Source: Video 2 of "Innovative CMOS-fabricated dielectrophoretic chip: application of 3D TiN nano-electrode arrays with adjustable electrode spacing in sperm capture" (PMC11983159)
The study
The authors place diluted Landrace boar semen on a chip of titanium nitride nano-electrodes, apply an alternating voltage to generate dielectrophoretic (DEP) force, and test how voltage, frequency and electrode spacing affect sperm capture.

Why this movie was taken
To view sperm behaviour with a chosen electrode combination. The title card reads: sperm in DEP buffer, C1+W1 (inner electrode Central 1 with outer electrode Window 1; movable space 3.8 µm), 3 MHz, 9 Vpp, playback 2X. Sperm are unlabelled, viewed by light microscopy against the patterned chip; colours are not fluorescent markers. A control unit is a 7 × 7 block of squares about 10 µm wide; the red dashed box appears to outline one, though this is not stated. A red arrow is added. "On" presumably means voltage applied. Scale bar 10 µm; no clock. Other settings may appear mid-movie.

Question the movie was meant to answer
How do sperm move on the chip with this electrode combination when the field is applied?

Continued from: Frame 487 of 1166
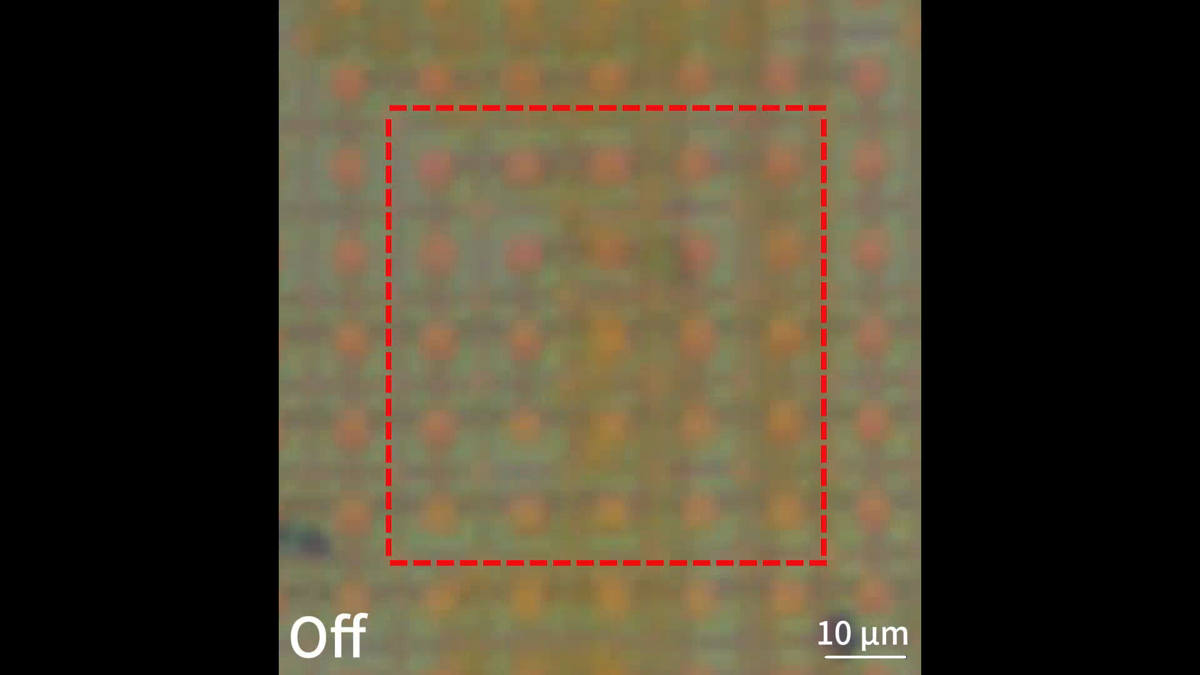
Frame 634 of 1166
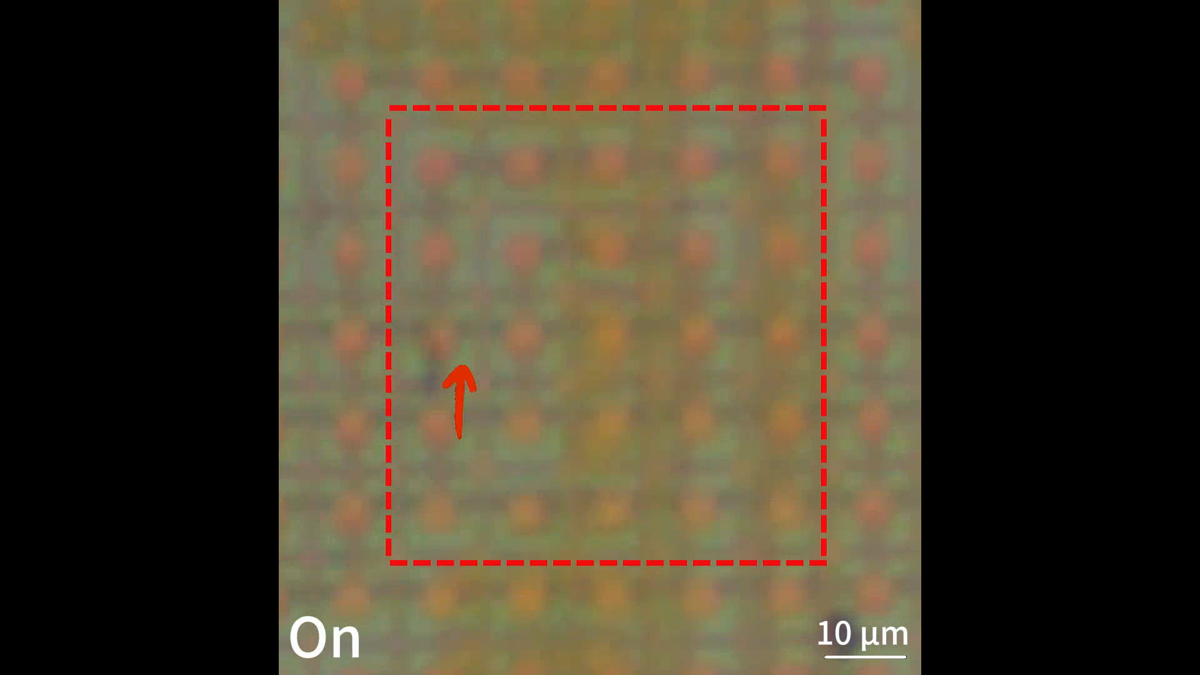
Three sperm respond differently to the same field, so holding depends on the cell as well as on the voltage. One head, already moving along the outside of the zone while the field was off, reaches the boundary around switch-on at frame 521 and is inside it by about frame 531. It then stays beside the same squares of the outermost column for about 100 frames, within a patch of roughly 10 by 15 µm. There it swivels, fades and darkens as at C1+W3, sometimes just outside the boundary and sometimes just inside. Its approach began before the field, so only the lingering is a candidate field effect, and adhesion could also explain it.

A fainter sperm that lay inside the zone glides slowly outward with its tail trailing. It crosses one boundary at about frame 545, then curves along the outside of the zone. Its contrast stays comparatively steady, so it probably swims without rolling. In other mammals, non-rolling sperm follow circular paths set by an asymmetric beat (PMC8387022). Neither boundary nor switch-on visibly stops it.

A third sperm crosses the whole zone in about 20 frames, passes close to the lingering one and leaves by about frame 625. The field is therefore not a general barrier or trap.

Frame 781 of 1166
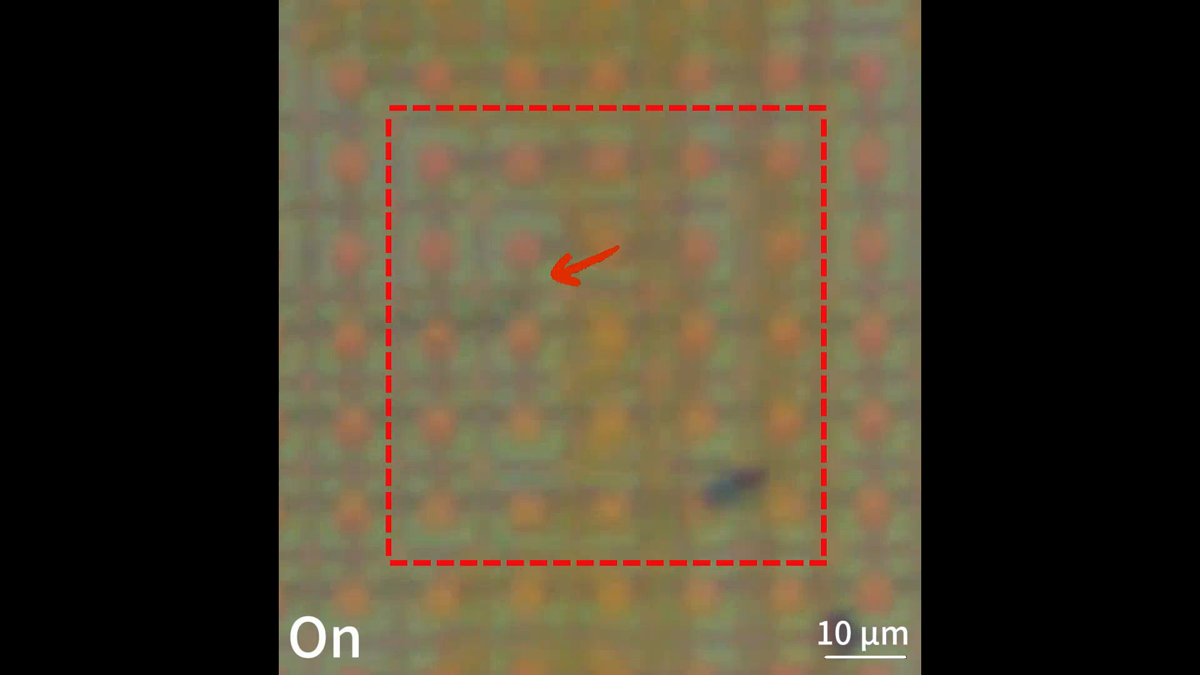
The hold at the boundary ends with the field on, after a second sperm arrives there. The lingering head is still beside the outermost column at about frame 643. Another sperm enters near that side, and by about frame 655 two heads lie within a few micrometres of each other at the boundary. At about frame 663 they part: one moves along the outside, the other turns inward. Contact or simple swimming could have freed the held cell, and which head it became is uncertain.

The sperm that turned inward comes within about 10 µm of the centre, then roams that quarter of the zone, passing near the outer column more than once without settling. With several heads crossing its path, its identity is only probable. Such roaming fits flagellar thrust winning where the field gradient is weak.

The slow, faint sperm meanwhile completes a wide loop. It follows the outside of the zone, re-enters, curves across the interior with its tail visible and leaves again at about frame 751. Its course across boundaries in both directions fits steady circular swimming better than steering by the electrodes.

Finally, another head, about 9 µm long, appears near the opposite corner inside the zone, so the boundary does not exclude incoming cells either.

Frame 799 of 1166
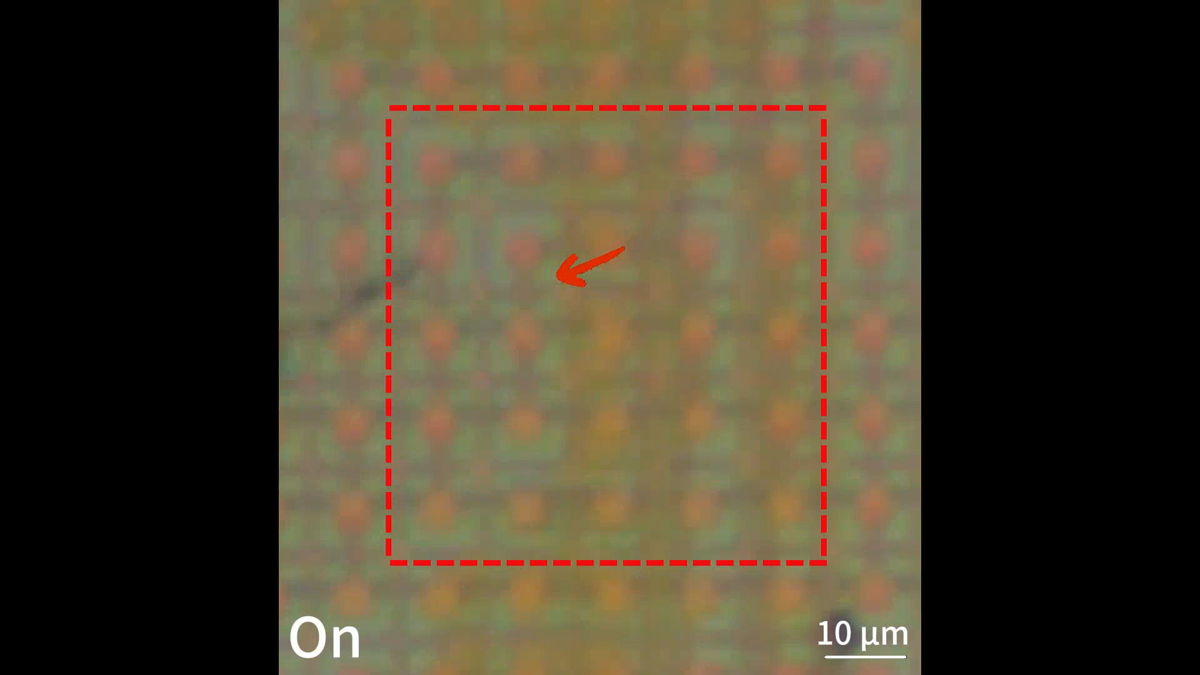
Swimming appears to be overcoming any dielectrophoretic hold within the 50 µm zone, as both sperm inside leave their positions while the field stays on. The cell near the corner swings from oblique to nearly in line with the columns, straddles the adjacent boundary at about frame 789, and then appears as a fainter body outside it. Travel along the new long axis after a turn fits flagellar propulsion, although a field torque could have helped it turn. It crosses without a pause, so the outer electrode did not stop it.

The fainter cell moves from the inner squares to the outermost column, its outline changing from long and thin to compact, as expected of a flat head rolling or tilting. It slows there over the last frames, too briefly to call a hold. An elongated body then straddles the boundary, probably this cell leaving. Another dark body was just outside moments before, however, so an incoming cell, or two heads meeting, is possible.

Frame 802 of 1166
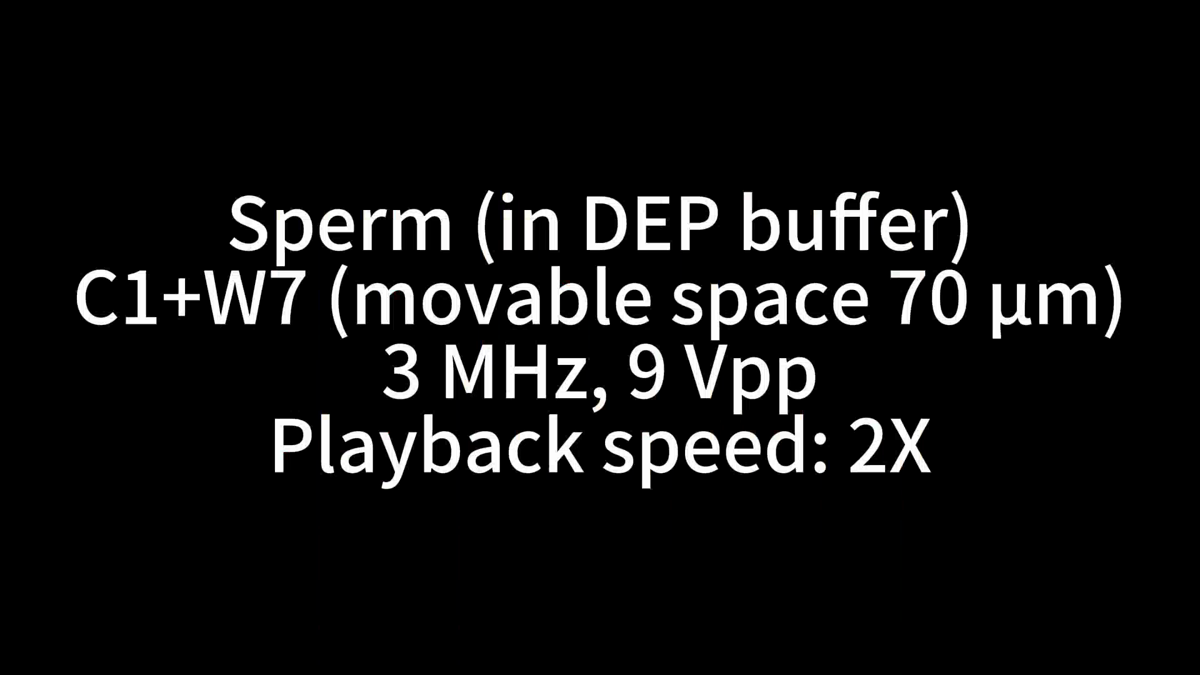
The C1+W5 run ends without a captured sperm. The last cell seen is a dark, elongated body, mostly outside the zone with its tip at the boundary. It stretches about 14 µm, more than one head, so it may include midpiece, or two heads in line, or be smeared by movement. Its heading remains unclear, and the run stops without showing what happens after switch-off.

The experiment now moves to C1+W7, 70 µm at the same frequency and voltage. No sperm are in view, so their response is unknown. A whole boar sperm could now fit inside with about 20 µm to spare, and the average field between the central electrode and the window should fall by roughly another 30%, so swimming should dominate over most of the area.

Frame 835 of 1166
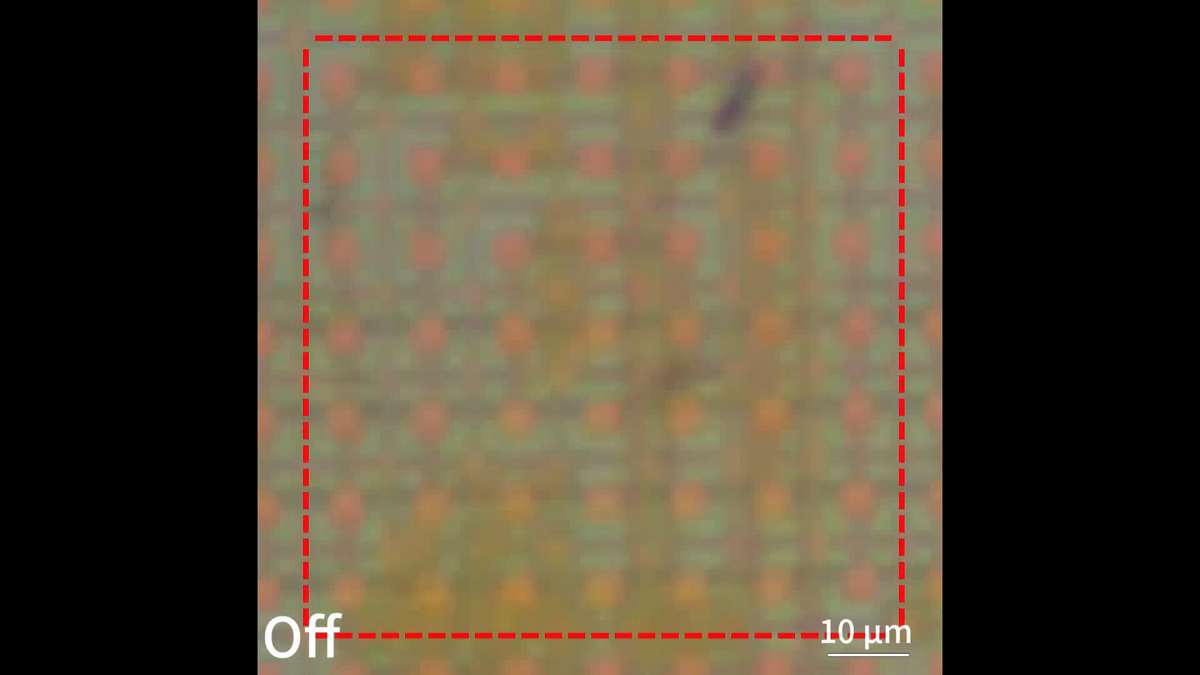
With the voltage off, a sperm already lies inside the outermost row of the zone, so cells can reach this position without a field being on at the time. Closeness to the boundary is therefore weak evidence of dielectrophoretic holding: entry, and even lingering there, needs comparison with this baseline. Its dark head is about 9 µm long and 3 µm wide, near the 7.6 by 3.8 µm of an unstained boar sperm head (PMC6433247) once blur and slight rolling are allowed for. It lies obliquely between two squares, centred about 8 µm inside the boundary. No tail is resolved, so one view cannot separate swimming from adhesion.

A fainter, blurred body about one square from the centre is probably a second sperm out of focus, and other faint bodies lie near the far side. The zone now spans seven by seven squares, about 74 µm, matching a whole control unit. If these cells move toward the boundary or the central square after switch-on, but not before it, their paths will be the useful test.

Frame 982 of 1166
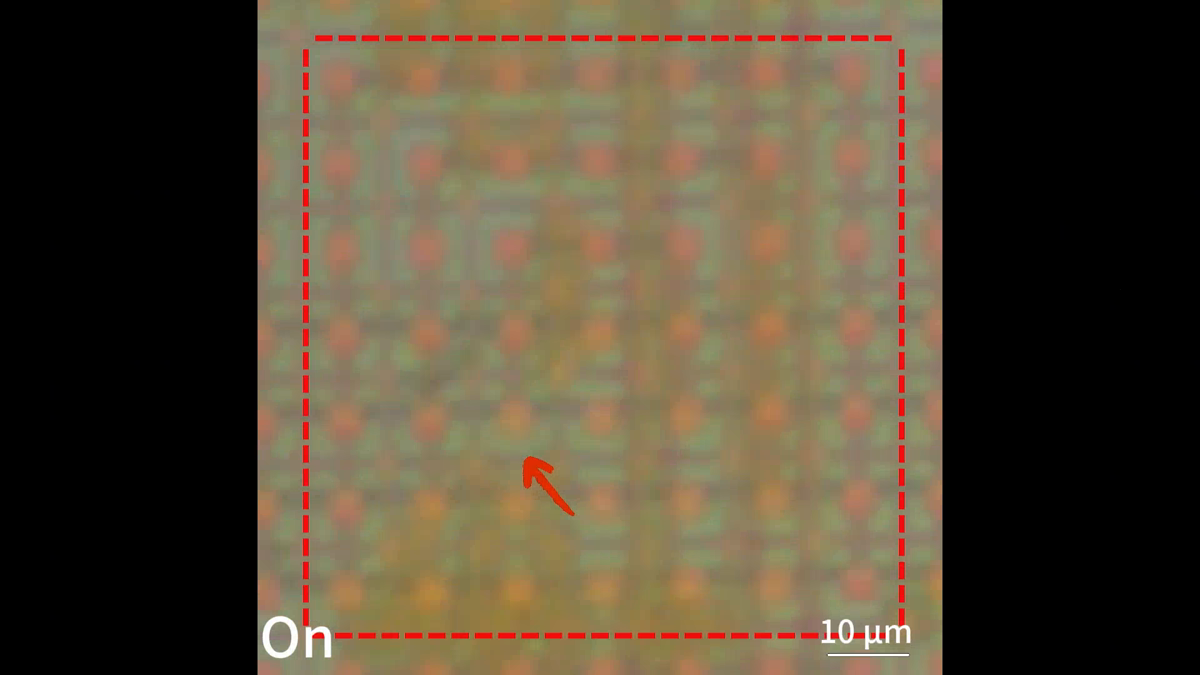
Free swimming explains most of what the sperm do, because they enter, leave and linger before the voltage is applied. The cell in the outer row swims out within a few frames. The blurred body near the centre comes into focus as a sperm, swims outward and crosses the boundary at about frame 873, still with the field off. A third sperm comes in from the side by about frame 851 and stays in one patch between a corner and the centre, turning and fading much as the lingering cells did in earlier runs. Lingering of this kind therefore does not need the field, at least over some 35 frames.

Switch-on at frame 887 brings no obvious jump. This third sperm probably remains in the same region for the rest of the interval, its head swinging, darkening and fading as it rolls or changes depth, and it drifts from about 28 to 17 µm from the centre. The shift could be a weak inward pull, but slow swimming with repeated turns would look the same.

Another sperm travels along the outermost column, slows there, comes close to the first at about frame 955 and then leaves through a neighbouring boundary. Neither centre nor boundary clearly captures it.

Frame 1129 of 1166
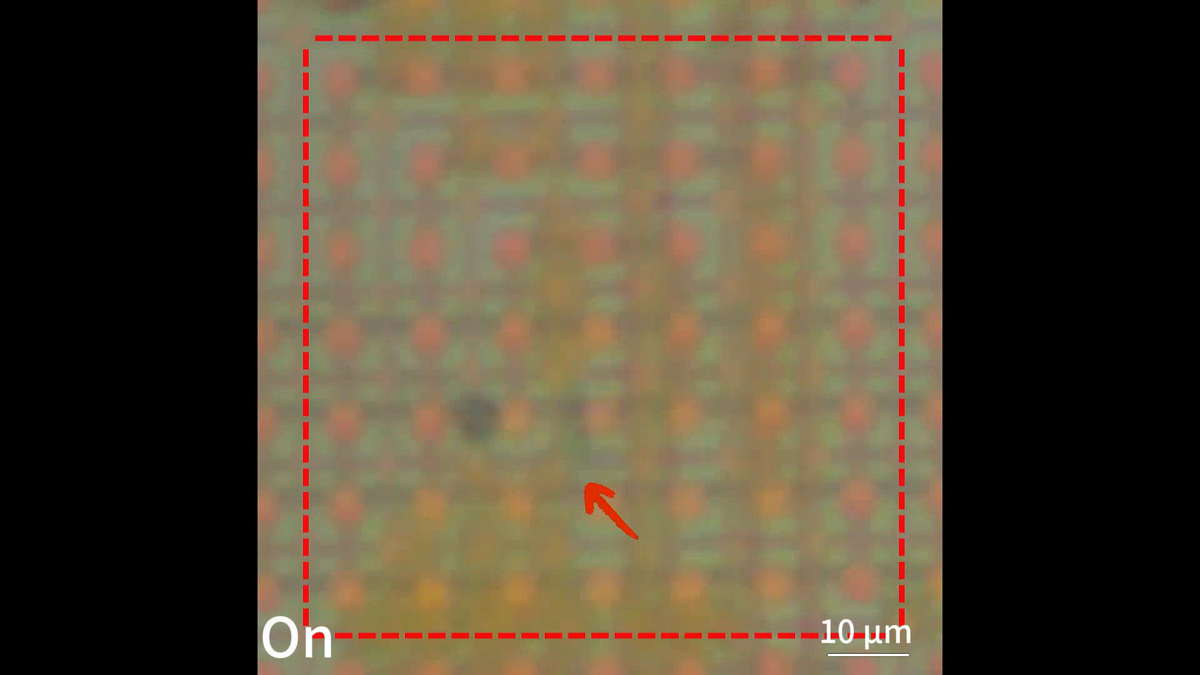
The sperm that has stayed in this part of the zone first moves outward to the outer column, pauses there, and then returns toward the centre, all with the field on. Its head shifts from about 17 to 28 µm from the centre by about frame 1027. For some 30 frames it swings and fades about 9 µm inside the boundary, and then it works back to about 13 µm from the centre by frame 1087. Travel in both directions is not what a steady pull toward either electrode would give. The pause near the boundary could be a weak hold, brief surface contact or tight turning.

Traffic through the zone rises sharply. Several other sperm enter from different sides between about frames 1051 and 1123 and cross or curve through, some leaving again, so the field does not stop most cells. One newcomer comes in through the outer column, and by frame 1129 two heads lie side by side, roughly 10–19 µm from the centre. One is narrow and the other a rounded spot about 5 µm across, as expected of flat heads rolling or tilting. They may be interacting, or both lingering in the same region, and identity is uncertain wherever their paths meet.

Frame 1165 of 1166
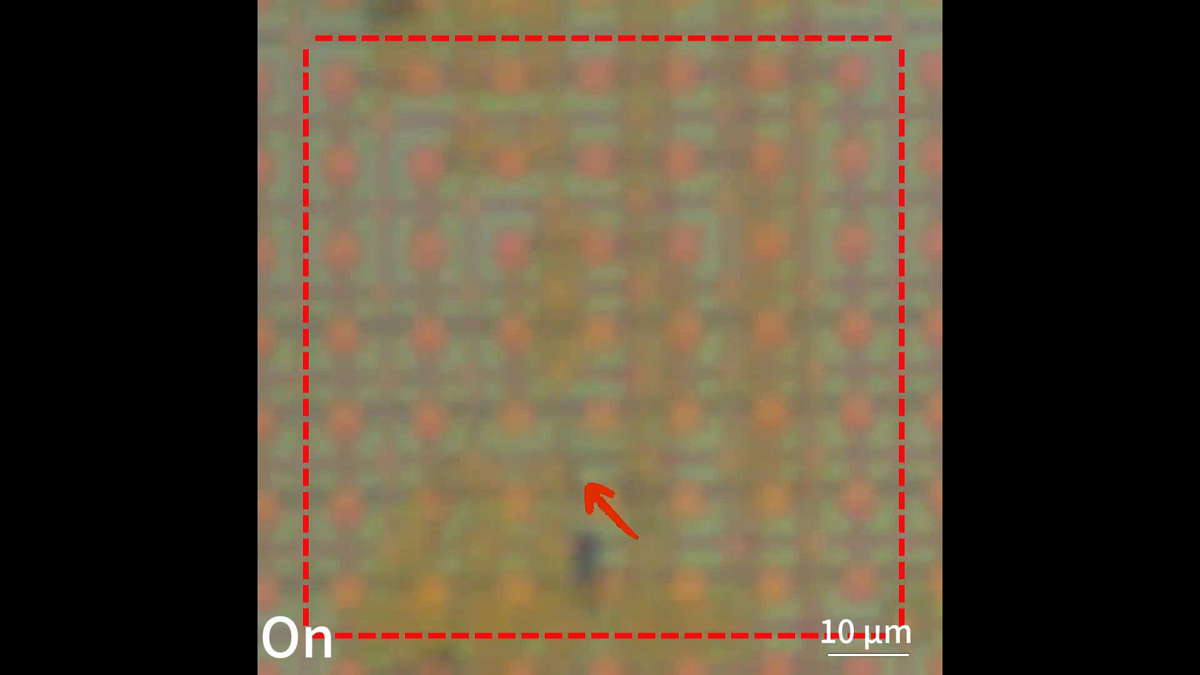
The two sperm near the centre keep close company, and their patch shifts outward without capture. Their heads lie side by side or overlap repeatedly, swinging between lengthwise and crosswise, and at about frame 1151 a third sperm that came in from the far side reaches them. Overlapping heads make individual paths unreadable, but two or three cells are probably turning around one another. Sperm of other mammals can tether briefly to each other as well as to surfaces (PMC4354980), so contact between cells could keep them together here, as could a shared surface or field effect.

From about frame 1151 the heads lie progressively farther from the centre, the last one about 28 µm out and 9 µm inside the boundary. Moving off while still close together fits joint swimming better than a steady pull inward or a fixed anchor on the chip.

The movie ends with the field on, so release is untested. Across the spacings, stays beside the box or boundary lasted roughly 100 frames or more at C1+W1, C1+W3 and C1+W5. Only the C1+W3 stay lasted to the end of its run, and at none of them was adhesion excluded.

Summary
Each boar sperm carries compact DNA in a flat head and should be driven by dynein-powered flagellar bending. The applied field can polarise the cell and add a dielectrophoretic force, which must compete with that thrust, drift and surface adhesion. With no clock, times are frame numbers.

At C1+W1 (frames 35–207), one sperm stayed within about 18 µm of the boxed square from about frame 65 and left with the field on, just after a second sperm reached it at about frame 189. At C1+W3 (frames 243–449), a sperm crossed the zone in about 30 frames, then stayed at the far boundary from about frame 337 to the end, swivelling with little travel. At C1+W5 (frames 485–799), one sperm lingered at the boundary from about frame 531 to at least frame 643, while another crossed the zone in about 20 frames and a slow one looped through the boundaries. At C1+W7 (frames 835–1165), sperm entered, left and lingered before switch-on at frame 887; afterwards one drifted to and fro between boundary and centre, and two or three gathered briefly.

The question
The movie answers this partly. For C1+W1, the combination named in the background, a sperm moves around and across the boxed square for roughly 120 frames with the field on, without being pinned, and then leaves. As the enclosed zone widens, sperm range more freely: they linger at the boundary at C1+W3 and, less lastingly, at C1+W5, and mostly wander through the zone at C1+W7. A field effect is not isolated. The C1+W1 and C1+W5 cells were probably already nearby before switch-on, a C1+W7 sperm lingered with the voltage off (frames 851–885), no release after switch-off is shown, and there are few cells per spacing. Another movie of the study, with all electrodes on, does end with the voltage off: a swivelling sperm kept near one place then moves away, though other sperm had just reached it.

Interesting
1. Held sperm kept moving their heads, and stays ended or shifted when another sperm arrived (frames 189–195 and 655–663). A weak tether, electrical or adhesive, may hold the head while the flagellum beats, and a collision may free it. I am fairly sure of the stays and of the timing, but not of the cause. Repeated on/off cycles at low sperm density, with immotile sperm as controls, would test it.

2. Two swimming styles appear. Most heads flicker between dark and faint, as rolling or changing depth would cause; one slow sperm at C1+W5 kept steadier contrast and followed a wide curve across the boundaries (frames 485–751). Non-rolling bull sperm swim in circles (PMC8387022), so rolling may decide how a cell meets the electrodes. Confidence is moderate. Three-dimensional tracking with the field on and off would test it.

3. Sperm still travelled, and more of them entered, late in the last run (frames 1051–1165), so at least some stay motile in this buffer during field exposure. Fresh cells arrive throughout, so survival of any one cell is unproven. Tracking the same cells with viability dyes and mitochondrial potential probes, against unexposed and no-buffer controls, would test this.

